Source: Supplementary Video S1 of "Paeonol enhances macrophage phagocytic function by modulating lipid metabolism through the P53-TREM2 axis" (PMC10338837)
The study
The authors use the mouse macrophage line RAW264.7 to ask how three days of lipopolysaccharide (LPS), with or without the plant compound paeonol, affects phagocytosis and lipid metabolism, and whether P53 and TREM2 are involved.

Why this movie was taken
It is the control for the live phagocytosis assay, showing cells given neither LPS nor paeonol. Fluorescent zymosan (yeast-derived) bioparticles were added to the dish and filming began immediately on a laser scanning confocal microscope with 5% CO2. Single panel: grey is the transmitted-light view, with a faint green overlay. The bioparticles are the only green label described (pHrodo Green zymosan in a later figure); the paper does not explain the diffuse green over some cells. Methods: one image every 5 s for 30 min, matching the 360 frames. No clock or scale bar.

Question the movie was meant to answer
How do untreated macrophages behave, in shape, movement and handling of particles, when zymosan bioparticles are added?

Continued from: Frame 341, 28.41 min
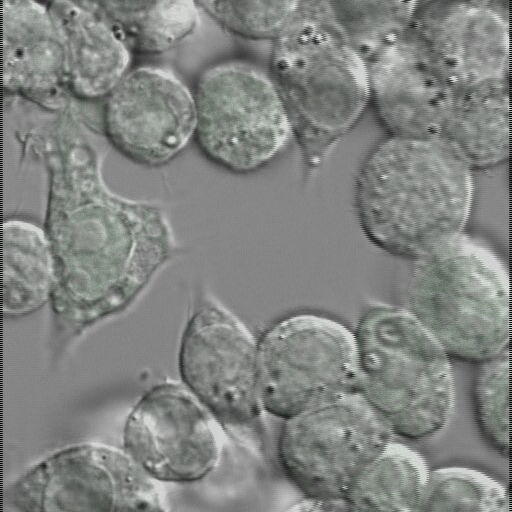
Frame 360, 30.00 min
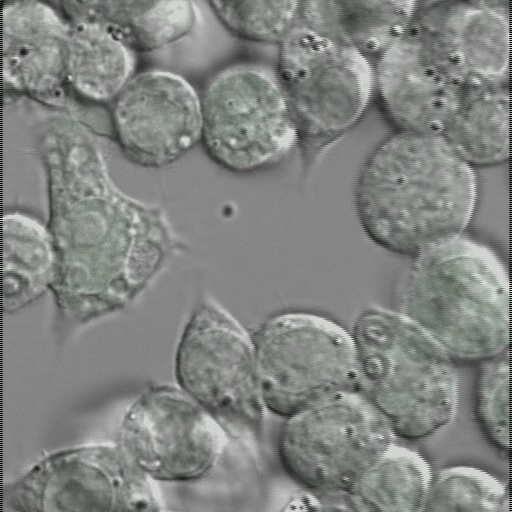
The untreated macrophages end the half hour restless but sparing in uptake: one cell most likely captured two bodies, while most exploratory sheets folded back empty. The elongated cell keeps both cargoes in distinct rings, now aligned along its flank as its pole tapers, probably carried by cytoplasmic flow. About 17 minutes after the first apparent closure, the first cargo stays dim. The second cargo's core shows label signal again in the last half minute, clearly above its dark rim but only about as strong as in the nearer body while it was free. That supports its identity as the captured body. Return to focus explains it better than a gain, so acidification remains unshown.

The granule at the upper cell's tip proves to be a loose particle: it leaves by 28.66 min, lingers nearby, then wanders into open medium after 29.25 min, flipping between bright and dark with depth. It was neither internal nor firmly bound.

The ringed compartment in the spread cell's left-hand neighbour sharpens from about 28.7 min around a bright core. It resembles the captured cargo, but no entry was seen. The spread cell loses its hooked strands by about 29.5 min, keeping its refilled upper end.

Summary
RAW264.7 macrophages search by pushing out thin, probably actin-driven sheets and pulling them back unless something adheres. For the first ten minutes, veils, ruffles and spikes form and collapse within tens of seconds to a few minutes, while two small, enveloped bodies, whose cores already carry faint label-channel signal, drift free. The elongated cell of the lower cluster then reaches one body (about 10.95 min), arches a lip over it (11.2–11.4 min), surrounds its visible sides (11.6 min) and holds it within cytoplasm by about 12.8 min. The second body taken stays beside the same pole, disappears by 16.88 min, and a second round compartment becomes clear by 17.7 min. Both compartments persist to 30 min without becoming brighter than the free bodies. The spread cell meanwhile keeps redistributing cytoplasm among its processes, refilling its upper end by 28.41 min. No other capture is seen from start to finish. A similar body does linger out of focus beside the spread cell's left-hand neighbour (about 8.8–12.5 min), and a ringed compartment is visible in that cell from about 24.2 min.

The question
Partly. Shape and movement are answered clearly: untreated cells stay mostly rounded and move little, but remodel their edges constantly (0.00, 5.68 and 20.06 min). Particle handling is answered for one cell. The frames from 10.95 to 13.70 min support one engulfment, taking about a minute and a half from arching lip to enclosed cargo; 15.13–20.06 min support a probable second, whose cup was not seen. Retention is clear to 30.00 min. Acidification and digestion are not shown. The cargo is probably zymosan, since its cores carry label-channel signal and similar bodies appear in other dishes of the study, but this is not proven. With few particles in one field, and no treated cells here, the movie gives neither an uptake rate nor an LPS or paeonol effect.

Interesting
1. The nearer body wears a wrinkled, shape-changing envelope around an off-centre core (5.68 and 6.94 min), while the second and third have rounder, more even envelopes. The label-channel signal sits in the core. The nearer body could be a particle inside a cell fragment, making its uptake partly efferocytosis, or coated zymosan; the rounder halos may be partly optical. I moderately favour a membrane for the nearer body only. Test: membrane dye, annexin V and a constitutive zymosan label.

2. One cell probably took both bodies, the second after lasting association with its pole. The first uptake may have primed that site, or proximity may explain it. Confidence is low for priming. Test: present particles at controlled positions to many cells, with actin and Dectin-1 reporters.

3. The first cargo stays dim about 17 minutes after apparent closure, and the second only regains roughly the signal of the free nearer body (30.00 min). In another movie of this study (Video3), one cell's cargo brightens about fourfold while the cytoplasm around it stays flat, so a gain would be detectable. Acidification here could be slow, or missed by focus; signal present outside cells also means the label is not purely acid-dependent. The absence of a gain is fairly certain; its cause is not. The diffuse signal in some cells predates capture and fills nuclei, so it behaves like a soluble fluorophore of unknown source. Test: a pH-insensitive label beside pHrodo, bafilomycin, unlabelled controls and longer z-stacks.

